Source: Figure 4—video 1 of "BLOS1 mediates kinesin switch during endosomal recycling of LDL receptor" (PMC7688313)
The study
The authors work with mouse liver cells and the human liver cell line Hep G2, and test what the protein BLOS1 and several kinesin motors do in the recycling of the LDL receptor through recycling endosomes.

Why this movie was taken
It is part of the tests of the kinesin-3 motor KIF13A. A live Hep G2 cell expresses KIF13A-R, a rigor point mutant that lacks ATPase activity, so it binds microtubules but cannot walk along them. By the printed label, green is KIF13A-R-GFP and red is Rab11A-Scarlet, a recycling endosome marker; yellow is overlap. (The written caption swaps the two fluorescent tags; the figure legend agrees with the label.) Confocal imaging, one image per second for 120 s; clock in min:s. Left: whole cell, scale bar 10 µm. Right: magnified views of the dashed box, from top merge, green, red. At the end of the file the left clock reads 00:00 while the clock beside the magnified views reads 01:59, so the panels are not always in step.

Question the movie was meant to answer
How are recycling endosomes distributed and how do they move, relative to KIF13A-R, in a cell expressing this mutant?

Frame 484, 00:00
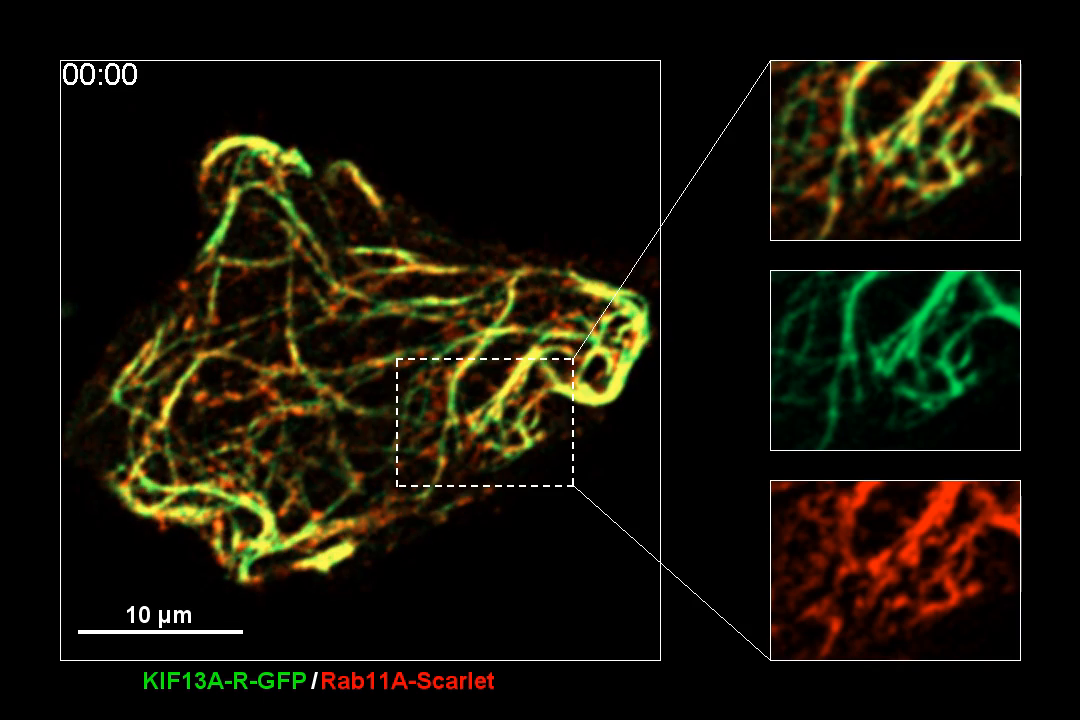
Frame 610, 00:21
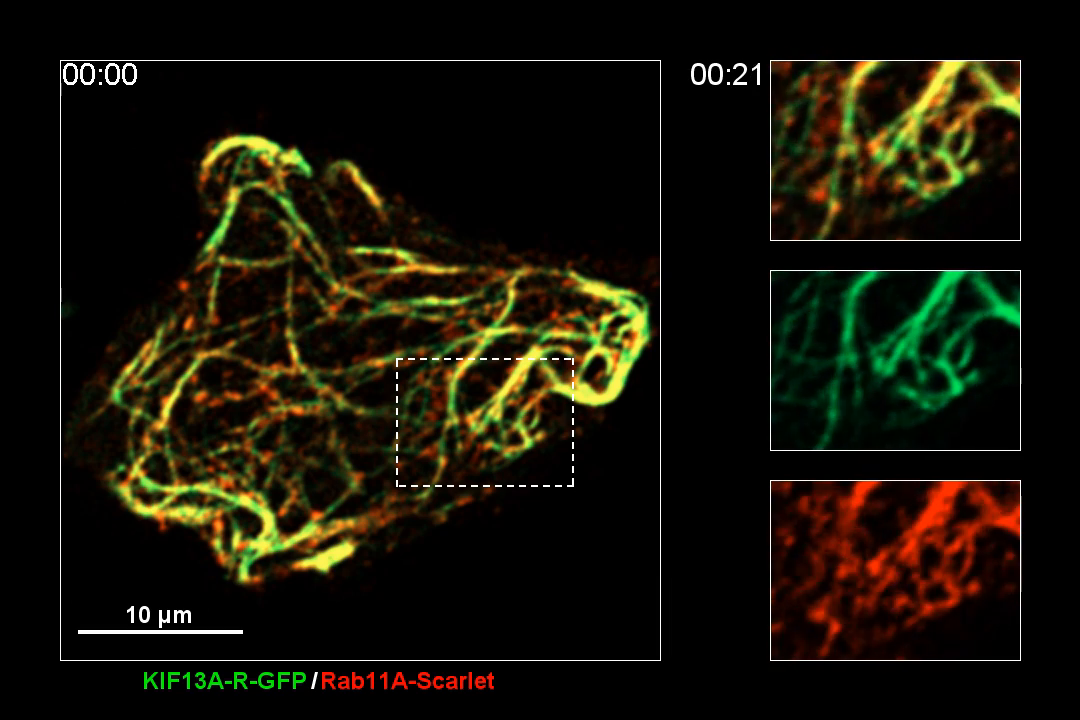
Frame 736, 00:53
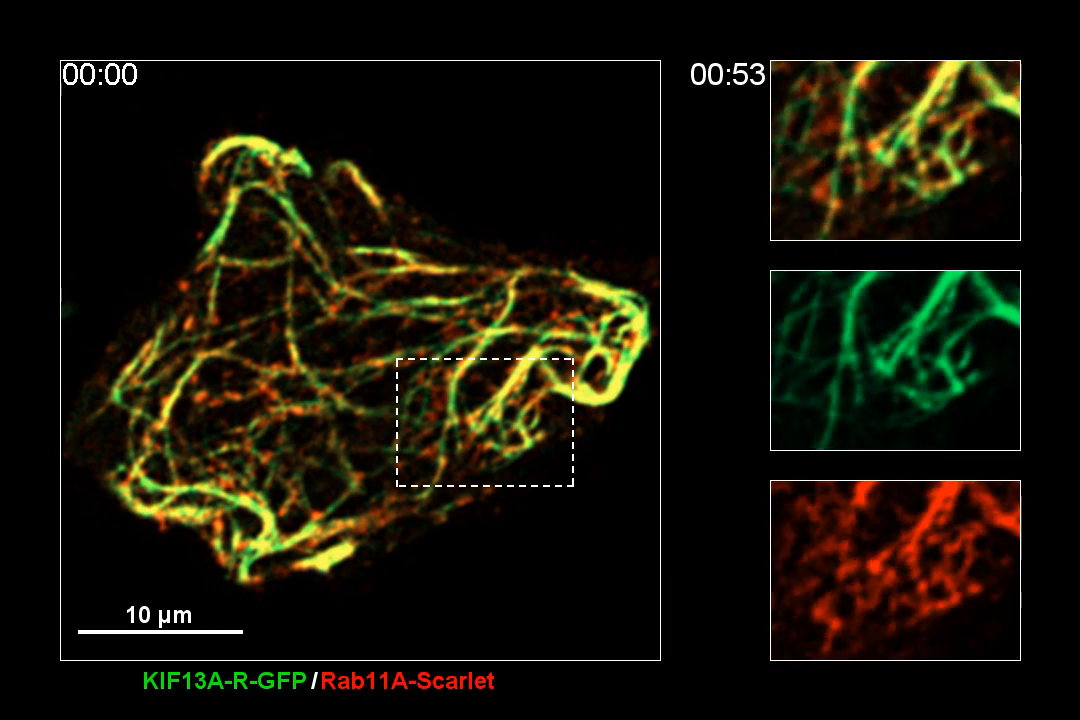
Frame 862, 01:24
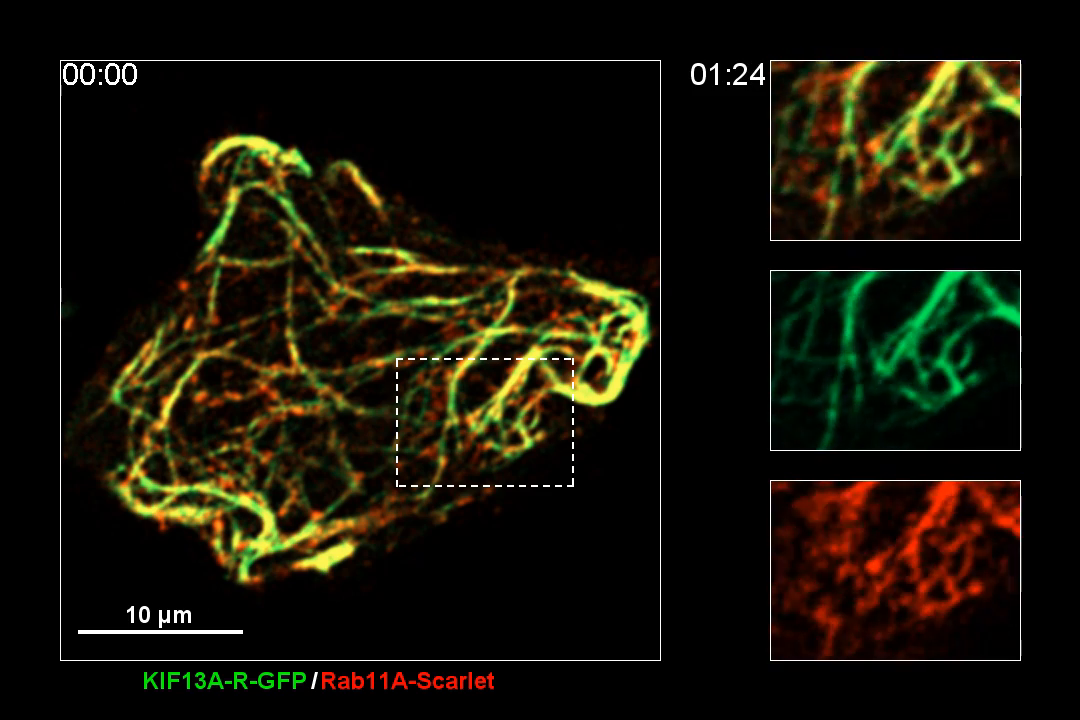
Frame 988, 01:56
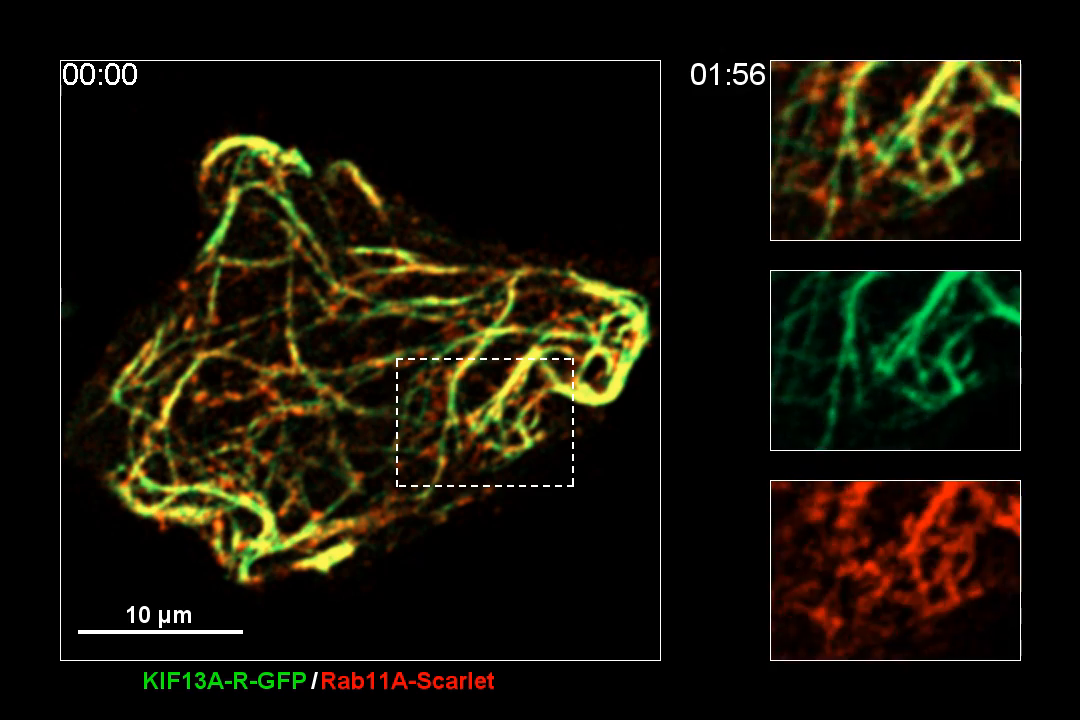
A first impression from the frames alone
One track loses Rab11A while keeping its rigor motor. Seen and noted: the middle of the upper long track loses about a quarter of its Rab11A by 00:53 with steady KIF13A-R, and its end nearest the shaft goes on losing it to 01:24. Rab11A nearby becomes hazier patches. The hooked filaments keep their Rab11A outlines over the same time, so the loss is selective between neighbouring tracks. Inference: motor-cargo attachment may be reversible and track-specific, with membrane leaving motors that stay clamped. This would separate cargo binding from track binding within one cell.

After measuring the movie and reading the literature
Rab11A dips on one track, then returns
In one cell whose motor protein is locked onto its tracks, a membrane marker on a short stretch of one track fades by about 30% and mostly comes back within about half a minute; a few other stretches, including part of one hook, fade as much, and nothing shows that membrane let go of the motors.

First, what is missing: one cell, one slice, display-scaled video, with no FRAP of either label, no z-stack and no raw bleaching curve. The cause of any local Rab11A change is therefore untested.

KIF13A normally pulls tubules of recycling endosome along microtubules. Its rigor mutant grips the microtubule and cannot step, so its membrane should be pinned. The first reader saw one track lose Rab11A while its motor stayed and hooked neighbours kept theirs, and proposed that membrane leaves clamped motors on particular tracks.

The dip is real. The middle of the long track falls to about 0.7 of its starting Rab11A at 48-58 s with KIF13A-R at 0.96-0.98. Among 432 size-matched track segments it is in the lowest 2-3% after correction for the cell-wide trend. Whole-field drift is under half a pixel. The replay repeats the first pass, so it counts once.

The story around it weakens. The middle is back at about 0.9 by 79-89 s, and the adjoining stretch gains over 20%. The upper end's loss is within ordinary scatter after correction; the stretch between stays modestly low. In a wider box around the dip, Rab11A falls only 12% and is back above its start ten seconds later, as expected if membrane shifts nearby or in z. Selectivity is partial: 5 of 7 hook segments held, but one fell as far as the track and another fell to 0.81; 9 segments elsewhere in the sample were as low at the same time. Against an ordinary coming-and-going, most dips do not refill: only 15 of 86 segments that ever fell 20% were back at 0.9 by the end.

Across the cell, Rab11A on tracks declines about 10% and off-track signal rises about 21%, with the total nearly constant. That could be slow release. But red noise at a fixed grey level grows more than green, and one slope-and-offset change fits the distribution, as rescaled bleaching would give. The same tag bleaches in the walking-motor movie. Methods mention no correction, outside-cell red stays at zero, and one simulated correction failed, so release is not excluded.

The paper says most, not all, of these endosomes were almost static; Fig. 4h shows this cell without quantifying change, and the supplements are stills. FRAP on the related KIF13B found stable attachment to Rab6 vesicles. What remains is a local, mostly reversible dip in one cell. Reversible, track-specific release from clamped motors is possible but not supported here.

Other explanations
(a) Track-specific release of Rab11A membrane from clamped motors (first reader). For: G steady while R falls at mid LT; dip in the 2-3% tail; 5 of 7 hook segments steady then; most dips elsewhere do not refill. Against: this dip refills; the next stretch gains; 1 of 7 hook segments falls as far; no departing carrier was tracked, and in one slice it is not shown that the lost membrane was motor-bound. About 12%.

(b) Slow cell-wide release from tracks. For: on-track -10%, off-track +21%, total flat. Against: one affine intensity change accounts for it and noise grows as with lost photons. About 25% as a contributor to the global trend; not excluded.

(c) Whole-field drift or focus: drift at most 0.45 px, G and sharpness stable. Unlikely. Z-motion of membranes alone remains possible and is part of the favoured reading.

(d) Rab11A protein cycling on and off membranes: cannot be separated from membrane motion here.

(e) Clipping: near-saturation fraction 0.30 at LT top and 0.88 in the bundle shaft in red, so loss there is underestimated and the shaft's steadiness proves nothing. Mid LT was not clipped (0.00).

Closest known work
Nearest: PMC7688313 (source, opened in passages). Same cell; reports retention and near-stasis. Left as new: only the description that Rab11A on a rigor track can dip about 30% and refill while the motor signal is steady, in 1 cell.

PMC7710357 (opened in passages): FRAP shows the related KIF13B does not exchange on moving Rab6 vesicles and is stably bound. Differs: walking motor, Rab6 exocytotic carriers, motor rather than cargo bleached. It weighs against easy release but does not test KIF13A-R.

PMC9081326 (KIF13A review, opened in passages): KIF13A-Rab11A interaction and dynamic tubules; no rigor-track release in the passages returned.

PMC8353518 (opened): search terms found nothing relevant.

PMC6280653 (not opened, abstract opening only): Rab22A, BLOC-1/2 and KIF13A. Guardia et al. 2016, cited for rigor mutants, was not found.

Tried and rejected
Whole-field drift or defocus: unlikely. Replay as independent confirmation: rejected, same frames. Histogram matching as the processing: the simulation moved on-track only 159.2 to 157.3 and off-track 19.1 to 19.5, and single-frame quantiles are not constant; an affine change fits. My first statements that the hooks generally fall as far, and that mid LT is ordinary scatter, were too strong: matched segments show 1 of 7 hook segments as low and mid LT in the 2-3% tail. Fig4-video2, fig4-video4 and fig5-video1 cannot test repetition. Not done: carrier tracking.

